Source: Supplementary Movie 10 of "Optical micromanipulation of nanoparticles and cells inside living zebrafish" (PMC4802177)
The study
The authors use optical tweezers (a focused 1,064 nm laser that can hold and move small objects) inside living, anaesthetised zebrafish larvae, to handle injected particles, bacteria and blood cells and to test how they interact with other cells.

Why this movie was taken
To examine the contact between an injected polystyrene particle and the endothelium, the cell layer lining the vessel. The view is a single grey transmitted-light panel with no fluorescent marker, showing a smaller blood vessel that contains erythrocytes (nucleated in fish). Blood flow was slowed with the anaesthetic tricaine. The operators can switch on several traps at once and steer them, or move the stage; the laser itself is not visible. Particles in most of the study's experiments were 840 nm or 1 µm across; the size here, the fish line and the exact age are not stated. Playback is 8x real time. No clock or scale bar is visible in the frames supplied.

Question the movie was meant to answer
How do the blood cells, the particle and the vessel wall respond when optical traps act on them?

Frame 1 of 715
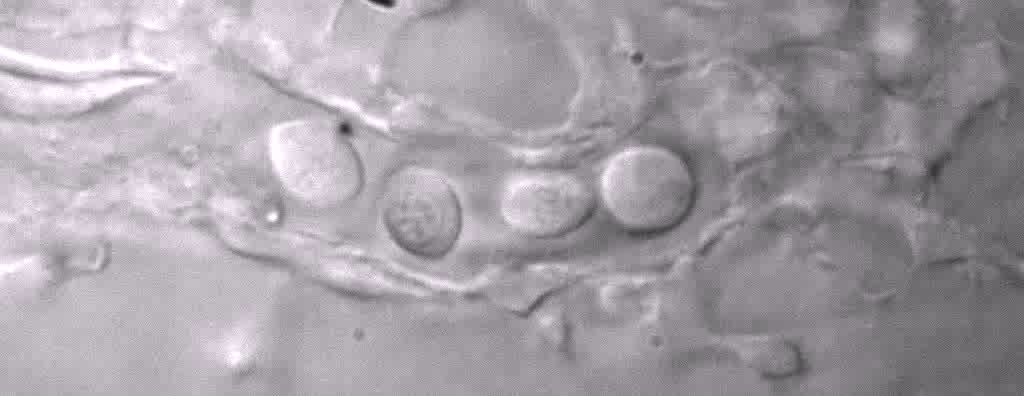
This is a small vessel in a living zebrafish larva, where a very thin endothelium separates the blood from the surrounding tissue. The two wall lines enclose a lumen only a little wider than its blood cells, and large rounded cells press against it from outside. Normally the heartbeat drives nucleated erythrocytes through such vessels, and they deform and brush the endothelial surface as they pass. Here tricaine has slowed the circulation, so drag on the cells is low and a trap can compete with it.

Four blood cells sit separately in the lumen with crisp outlines, which fits very slow or halted flow, though one frame cannot prove it. They are probably all erythrocytes. Their round to oval profiles may reflect flattened, elliptical cells seen at different tilts, and the grainy centres of two may be nuclei. The smooth, rounder cell at one end of the row could be swollen or simply turned differently. The cell at the other end is pointed on one side, so its membrane is not under uniform load.

A small bright body near the wall and a dark one touching that pointed cell are both candidates for the injected particle. The traps will test whether particle and cells move freely, stick to the endothelium or deform it.

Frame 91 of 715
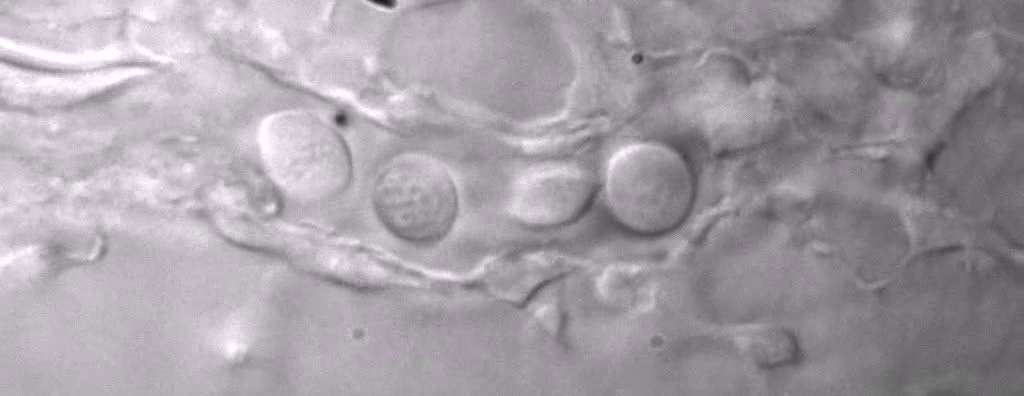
The blood here is nearly stagnant, although the heart probably still beats. The whole tissue pulses rhythmically by about a third of the dark body's width and drifts slowly by about half of it. Against the tissue, each blood cell moves only a small fraction of its own diameter: the grainy cell edges toward the wall beside the dark body, the pointed and round cells hardly move, and the oval cell mainly narrows and tilts. The row is therefore not carried along as one. Weak residual flow or a gentle trap could explain the remaining creep.

The grainy cell now looks rounder and the pointed cell's corner is softer, which probably reflects rotation of flattened erythrocytes, though slight refocusing could contribute.

The dark body follows the wall through every pulse and through the drift, keeping its distance from it. That is what a particle stuck to the endothelium would do; a trap fixed in the optics would have held it against the pulsing. The wall shows no clear deformation.

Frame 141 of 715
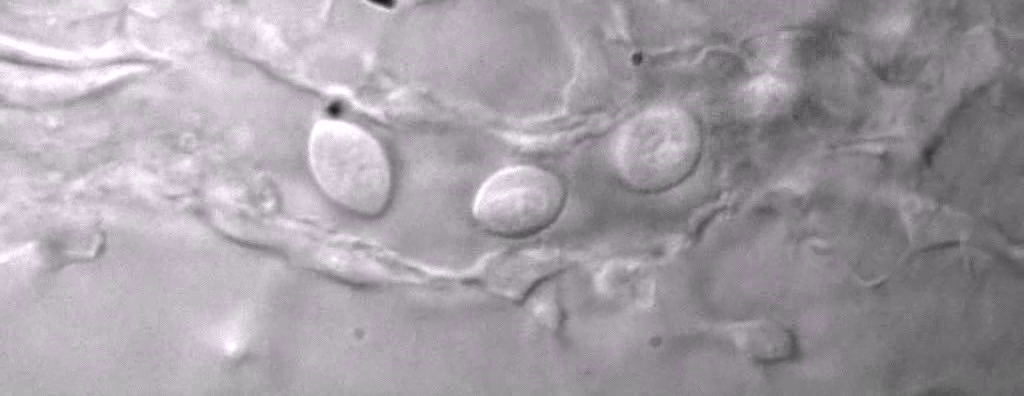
The stalled blood starts to move again, most likely because weak flow returns, although a trap nudging one cell could also begin it. After a near-still spell, the pointed cell turns and slides along the lumen until it sits under the dark body. The grainy cell then moves ahead and closes up on the two cells in front, so the row bunches at the far end. The jam then clears quickly, leaving three cells in view. The smooth round cell probably left through the far end and the oval cell took its place, but their identities cannot be traced with certainty.

The grainy cell changes from a disc to an oval as it moves, and the cell now at the far end shows a round profile with a probable central nucleus. Both fit flattened, nucleated erythrocytes tumbling.

The dark body does not follow the pointed cell. As the cell slides beneath it, the body shifts by about a third of its width toward the endothelium and still pulses with the tissue. The passing cell probably pushes it against the wall on a loose, yielding attachment; a trap holding it is unlikely while it follows the pulse.

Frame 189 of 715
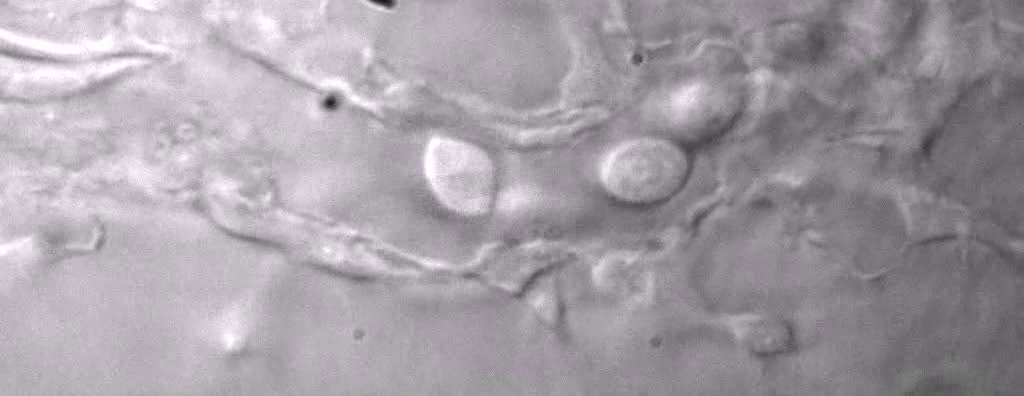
Weak flow seems to push these blood cells along in short steps, while something holds the pointed cell back. After a brief rest, the middle cell moves ahead and takes the place of the round cell, which shifts further along and out of focus. The pointed cell stays beside the dark body throughout this step. It then comes away from the wall and follows the others, so wall contact, crowding or weak adhesion to the particle could have delayed it.

As it leaves, its profile becomes smaller and two-cornered, from tilting, deformation or both. The dark body does not go with it. It keeps its place on the wall, moving only with the rhythmic pulse of the tissue, so it is probably attached to the endothelium and not yet trapped. No visible tether joins it to the cell, so any bond between them was weaker than its bond to the wall.

A blurred, bright body, probably another erythrocyte at a different depth, appears in the gap and stays there while the pointed cell waits. The lumen is therefore roomier in depth than my first note implied.

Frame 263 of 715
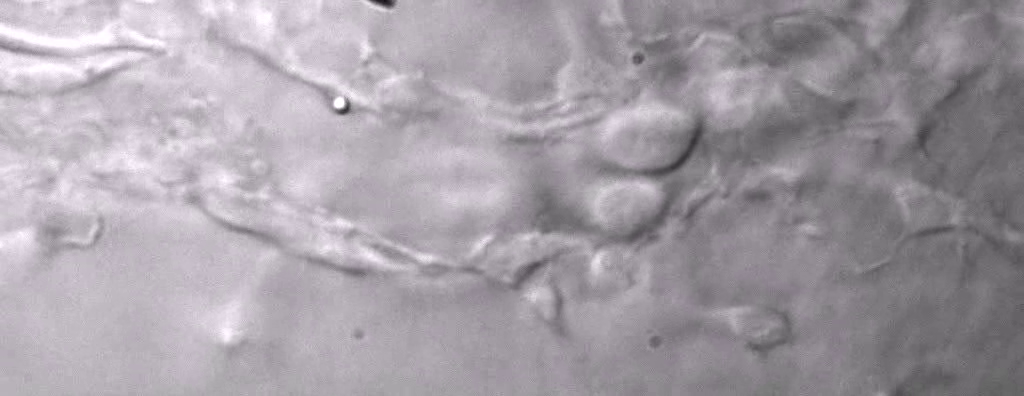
A trap now captures the particle, probably because it was switched on or steered here. The dark body rides the pulsing wall until shortly before the end of this interval, then jumps most of its own diameter along the wall and becomes a bright, sharply ringed bead. The tissue barely changes focus, so the bead moved in depth as well. From then on it hardly follows the tissue: it takes up only about a fifth of each pulse, where before it took up all of it. An attachment that let it slide, or broke, fits this; the small movement left may be the wall still tugging elastically on a trapped bead. The endothelium beside it shows at most a faint wedge.

Before this, one last push of flow brings the trailing cell, probably the pointed one, up to the oval cell. They squeeze past each other with flattened facing sides, then part into two smooth ovals lying abreast, as expected of elastic erythrocytes. They then only creep, while the blurred cell ahead moves on and fades. Stopped flow or crowding at the bend could explain the stall. Two cells fit side by side here, so the lumen is wider than I first said.

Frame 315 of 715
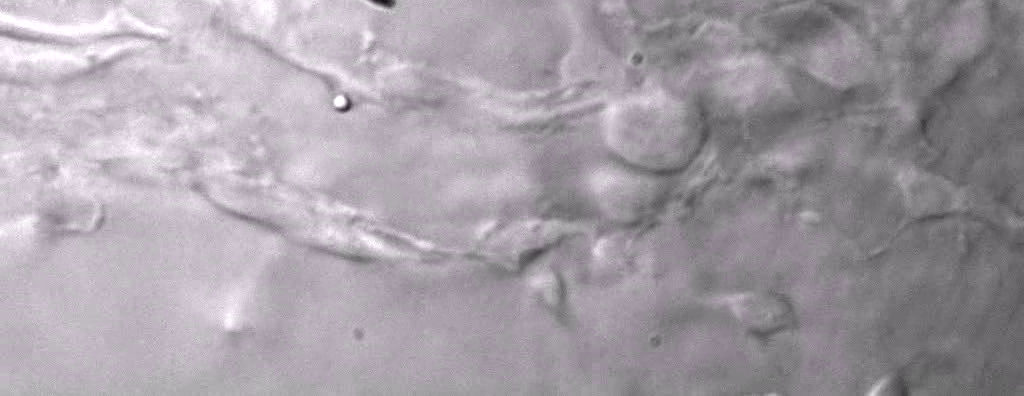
The trapped particle begins to pull the endothelium into a cone. The tissue keeps pulsing and, late in the interval, drifts outward until the wall has receded from the bead by about two-thirds of a bead diameter, as in a stage move. The bead stays fixed in the optics, so a trap holds it. The wall does not simply slide past: beside the bead its dark line bends inward and reaches the bead as a wedge, which deepens as the distance grows. The particle is therefore probably stuck to the endothelial membrane, which yields and stretches. The bead still picks up a small part of each pulse, as expected of an elastic link.

The two erythrocytes stay stalled beside each other, with no sign that flow has returned. The larger one slowly changes from an oval to a nearly round disc, probably by rolling toward a face-on view. Its neighbour loses its sharp outline, as if sinking or tucking beneath it. Crowding, relaxation or a trap acting on the larger cell could each drive this.

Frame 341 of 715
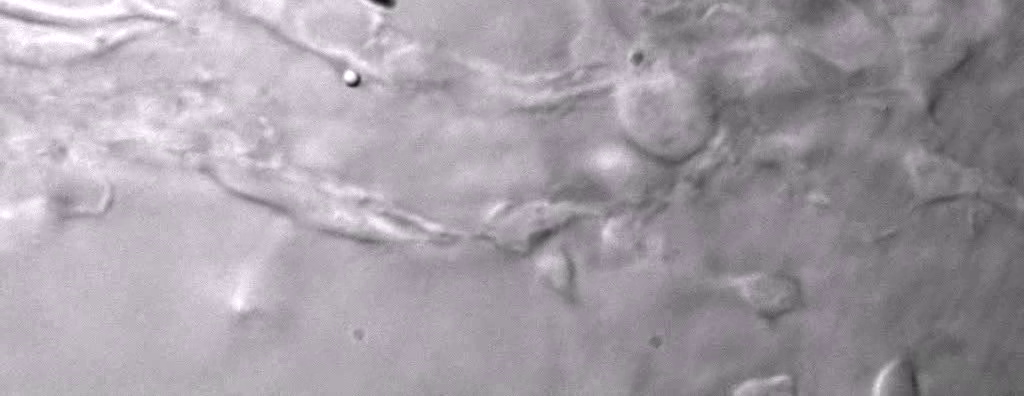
The endothelium wins the particle back from the trap. As the tissue moves on, the bead at first keeps its place in the optics and the wall is drawn out toward it as a clear cone, stretched by nearly a bead diameter since the trapping began. The bead is then tugged from its place, slips partly back toward it, and finally springs to the wall, closing the gap by about half its diameter. The cone shortens as this happens, and from then on the bead follows every pulse of the tissue. Elastic recoil of a stretched membrane, still bonded to the bead, would do this once the pull exceeded what the trap could hold. An operator releasing the trap would look much the same, but the bead's partial return toward the old trap position suggests the trap was still acting until the last moment.

The larger erythrocyte stays stalled, keeping roughly its place in the vessel, but its disc narrows to an egg shape with a blunt corner toward the opposite wall. Its membrane is probably moulding to that contact, or the cell is tilting again. Its neighbour blurs further, so it probably lies at another depth.

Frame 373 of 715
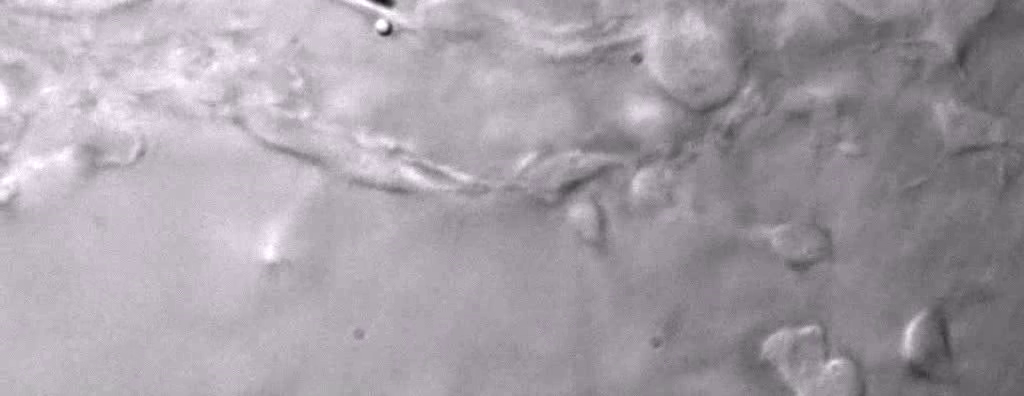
The endothelium now keeps the particle. The whole tissue shifts slowly and pulses, then makes one faster step at the end, carrying vessel and blood cells together as in a stage move. The bead travels with the wall line for about three of its own diameters and follows each pulse fully, settling only slightly closer to the wall. It has left the place where the trap held it, so the trap was either off or simply too far away to pull it back. Adhesion that outlasted the earlier pull fits best; a trap steered in step with both stage and pulse is very unlikely. A shallow wedge remains in the wall beside the bead, smaller than when it was being pulled, as expected of a membrane relaxing.

The larger erythrocyte keeps its place in the vessel through the same move, so flow remains stalled. Its blunt corner softens slightly, from relaxation or tilting, although small focus changes in nearby cells make this uncertain.

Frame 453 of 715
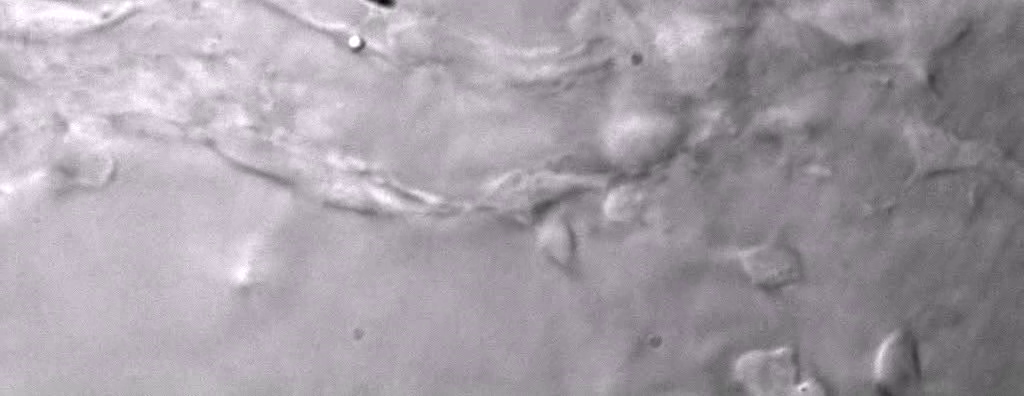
The endothelium still carries the particle. The whole tissue drifts in small steps, as with stage movement, and the bead travels nearly two of its own diameters with the vessel. It falls short of the tissue's full displacement by only about a third to half a diameter, and that difference seats it more squarely on the wall line. A fixed trap should have held it back more, so weak adhesion with little or no trapping force fits best. A steered trap is still possible, and the wall shows no clear tenting.

The two stalled erythrocytes rearrange in depth. The larger one loses its sharp rim first, then its disc fades; later its blurred neighbour broadens into a brighter oval near the opposite wall. Probably the cells roll or slide over one another, or a trap or faint residual flow shifts them. Some refocusing contributes, since the wall beside the bead also sharpens. Neither cell is swept along the vessel, so flow remains essentially stopped.

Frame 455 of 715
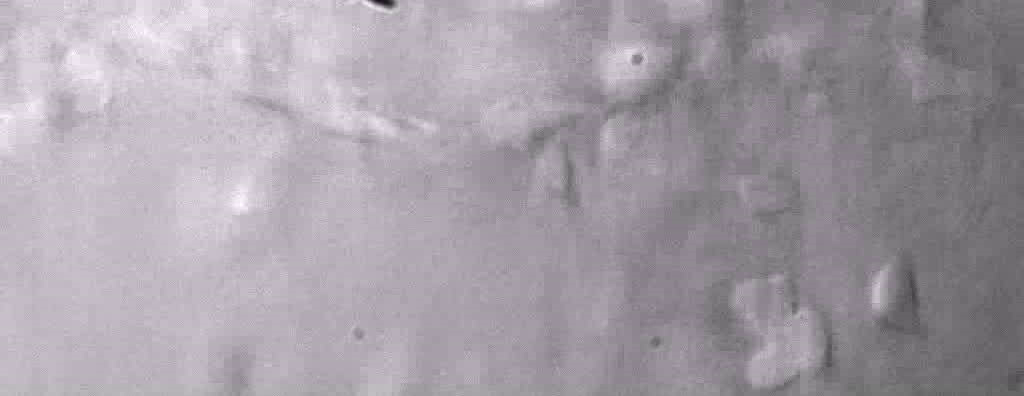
The vessel and everything in it move together here, so this is a large, fast displacement of the stage or fish, or a cut in the recording, not a response of the blood cells. The vessel wall, the bright oval beside it and the scattered cells beyond it all shift by about four bead diameters in the same direction, keeping their spacing. No cell is swept along the lumen, although so brief an interval says little about flow.

The bead is no longer in view, and its former spot is empty. The stretch of wall that carried it has also moved beyond the edge of the view, so a bead stuck to the endothelium should disappear in exactly this way. Nothing was left behind by a trap. This fits the adhesion seen before, but a bead lost from the wall could also be out of sight.

The dark dot now over the oval is not a nucleus or captured particle: it kept its position while the tissue passed, so it lies in the optics. Blur makes the cells' altered outlines unreliable as deformation.

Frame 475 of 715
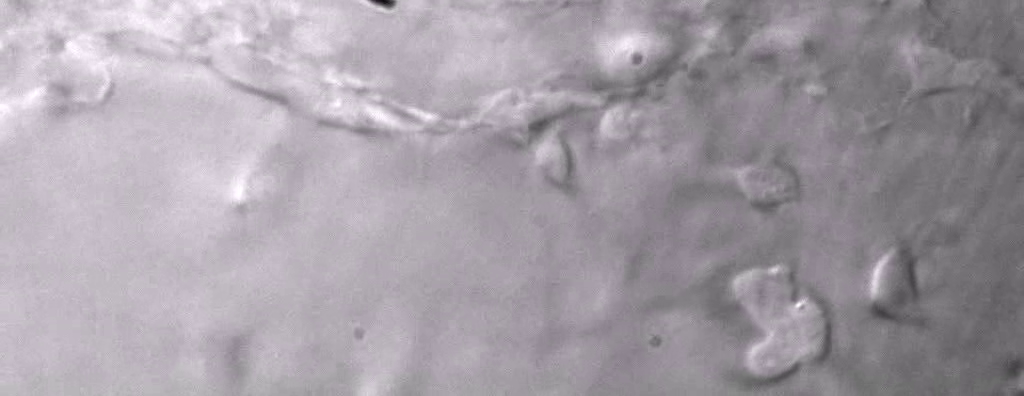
The blood cells keep their places in a vessel that only pulses. Once the outlines sharpen, the whole tissue moves rhythmically and drifts by about half a bead diameter, so the heart probably still beats. The bright oval erythrocyte in the lumen, the wall beside it, the oval cell tapering beneath that wall, the grainy cell with a thin extension and the lobed body further away all keep their spacing. For the erythrocyte that fits stopped flow, with no trap visibly displacing it. The wall here is the one opposite the particle, so the tapering, grainy and lobed bodies probably lie in tissue outside the vessel, where flow would not move them anyway.

The lobed body is probably two or more cells pressed together, or one irregular cell such as a leukocyte; its steady outline shows no crawling or engulfment. A tiny bright point in its notch could be a refractile granule or another particle, but it does not move independently.

The bead's stretch of wall stays outside the view throughout, so nothing can be said here about whether the bead is still attached.

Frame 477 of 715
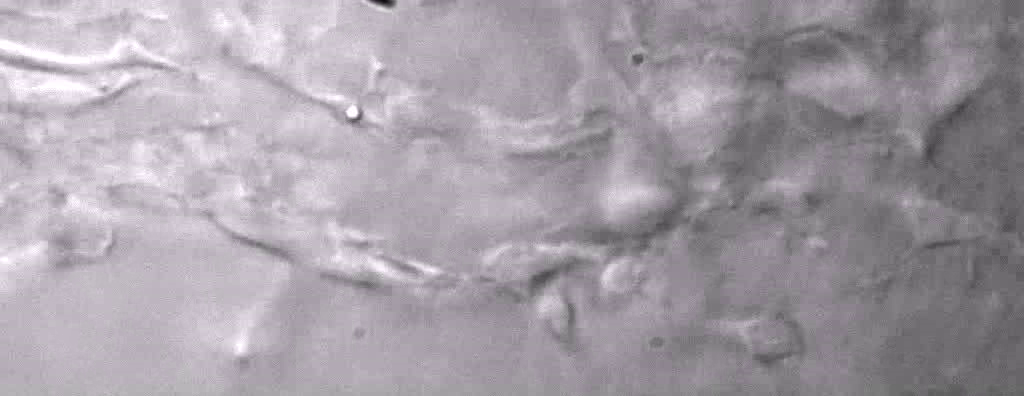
The endothelium still holds the particle: as the tissue returns to view, a bright, ringed bead sits on the dark wall line at almost exactly the same place along it as before the excursion, within about a tenth of its diameter. A bead loose in the blood would be unlikely to keep its place so well. The large pale cell, the tapering oval and the grainy cell all move together by about eight bead diameters, keeping their spacing, while the dark dots stay put in the optics. That is a stage move or a cut between stage positions, not blood flow or a cell response.

The bead therefore went out of view and came back with the wall. A trap fixed in place would not have stayed with it, so adhesion carried it, with little or no trapping force.

The return shows both sides of the vessel again, and confirms that the tapering and grainy cells lie beyond the opposite wall, so their stillness says little about flow. The wall shows no clear tenting at the bead.

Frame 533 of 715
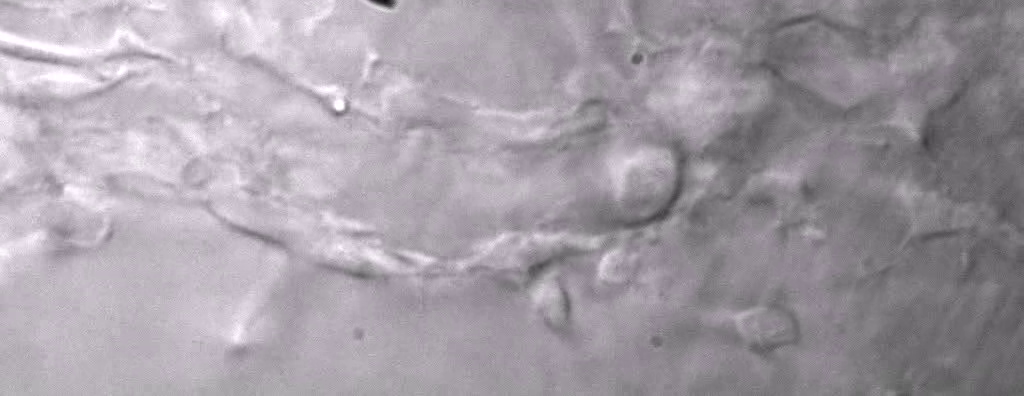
The trap recaptures the particle at the very start of this interval. As soon as the stage brings the bead back within about one diameter of the place where the trap held it earlier, it slides about two-thirds of its diameter along the endothelial line to that same place and stays there. The tissue shifts only about a quarter as far. From then on the vessel goes on pulsing but the bead does not follow, so a trap holds it, whereas before the capture it moved with the wall. The trap may have been on in the meantime, out of reach. The attachment let the bead slide along the membrane without letting the endothelium tent visibly.

The large blood cell, probably one of the stalled erythrocytes, comes back into view face-on early on. Its blurred oval becomes a round body with a grainy interior and a crisp curved rim, shifting slightly across the lumen, and then barely changes. A flattened, nucleated cell rolling or rising in depth would do this, whether by relaxation or under a trap. Refocusing probably contributes, because parts of the wall also change in sharpness. The cell is not swept on, so flow still looks stopped, and the smooth rim shows no clear pull on its membrane.

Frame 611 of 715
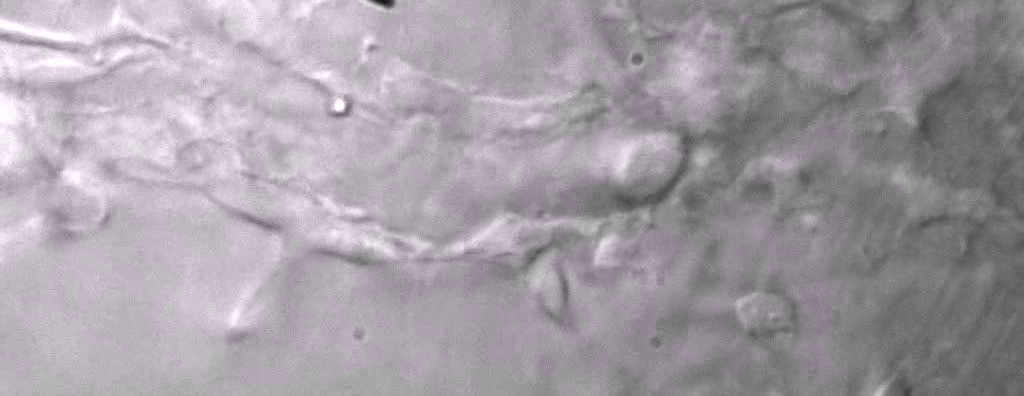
The trap goes on holding the particle while the endothelium moves away from it. The tissue creeps and pulses for most of this interval, then makes a faster step near the end, shifting in all by about one bead diameter. The wall, the large blood cell and the cells outside all shift in roughly the same direction, as in a stage move. The bead stays fixed in the optics and takes up almost none of the pulse. The wall line therefore moves outward past it, leaving the bead slightly on the lumen side. By the end the wall line dips toward the bead in a shallow wedge, so the membrane may be starting to be drawn out as it was in the earlier pull.

The large blood cell moves with the vessel, so flow remains stopped. Its rounded rim becomes more oblique, with a blunter corner, probably from tilting or crowding; refocusing probably contributes, since the cell outside the wall also changes outline.

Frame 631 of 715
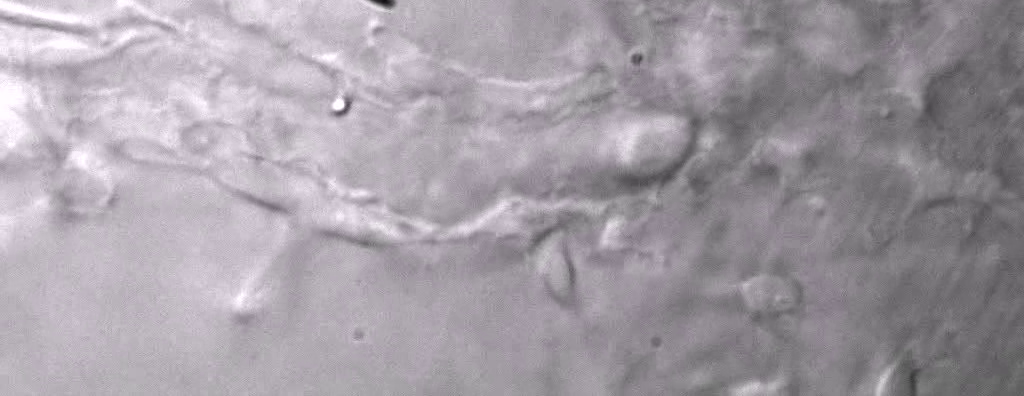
The trapped particle is pulled clear of the wall line, and the endothelium is drawn out after it. The vessel, the blood cell and the cells outside shift together in small steps by about one bead diameter, toward the wall's outer side, as in a stage move. The bead keeps its place in the optics throughout, so it now lies about two diameters inside the place where this pull began. The wall line bends sharply toward it, and a dark wedge fills the gap between them, narrowing from the wall to the bead. It was not there when the interval began, and it grows as the gap grows. A membrane still bonded to the bead and pulled into a cone fits this best; a fold coming into focus is less likely. The bond has therefore not clearly given way.

The large blood cell travels with the vessel, so flow remains stopped. Its outline flattens somewhat into a longer oval, probably from slow tilting or crowding, although the changing focus of neighbouring cells makes true deformation uncertain.

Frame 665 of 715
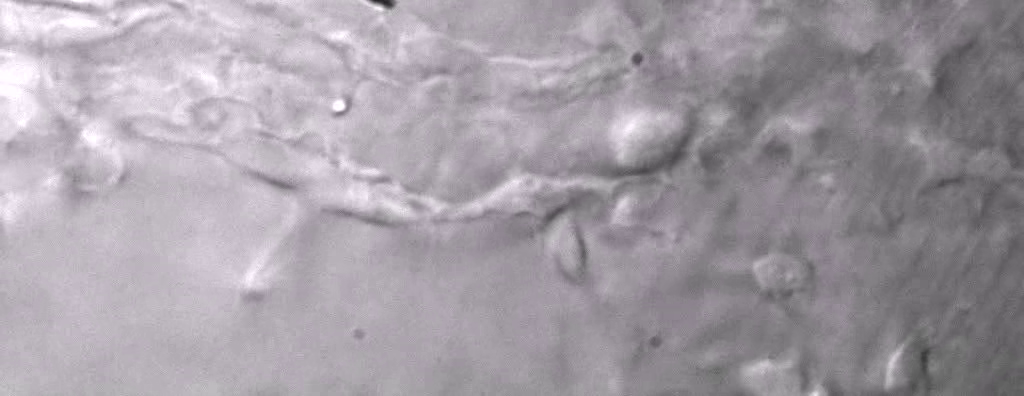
The endothelium now stays linked to the trapped particle by a lengthening strand. The walls and the cells outside creep on by nearly one and a half bead diameters, as in a stage move, while the bead stays fixed in the optics and ends further inside the lumen. A dark strand, broad at the wall and thinner toward the bead, spans the gap and lengthens with it. It was absent from this part of the lumen before the bead was pulled through. A membrane tether drawn from the wedge seen before fits best. Tethers are pulled from cells in culture in just this way, with an optically trapped bead (PMC3701085). A fold or cell border coming into focus remains possible.

The large erythrocyte follows the vessel only in part. From about the middle of the interval it lags by some two-thirds of a bead diameter, a small fraction of its own length, so the opposite wall closes on it and its margin there flattens slightly. A second trap could slow it, but a trap as firm as the bead's would have stopped it. Weak residual flow, rolling or tilting could produce so small a lag.

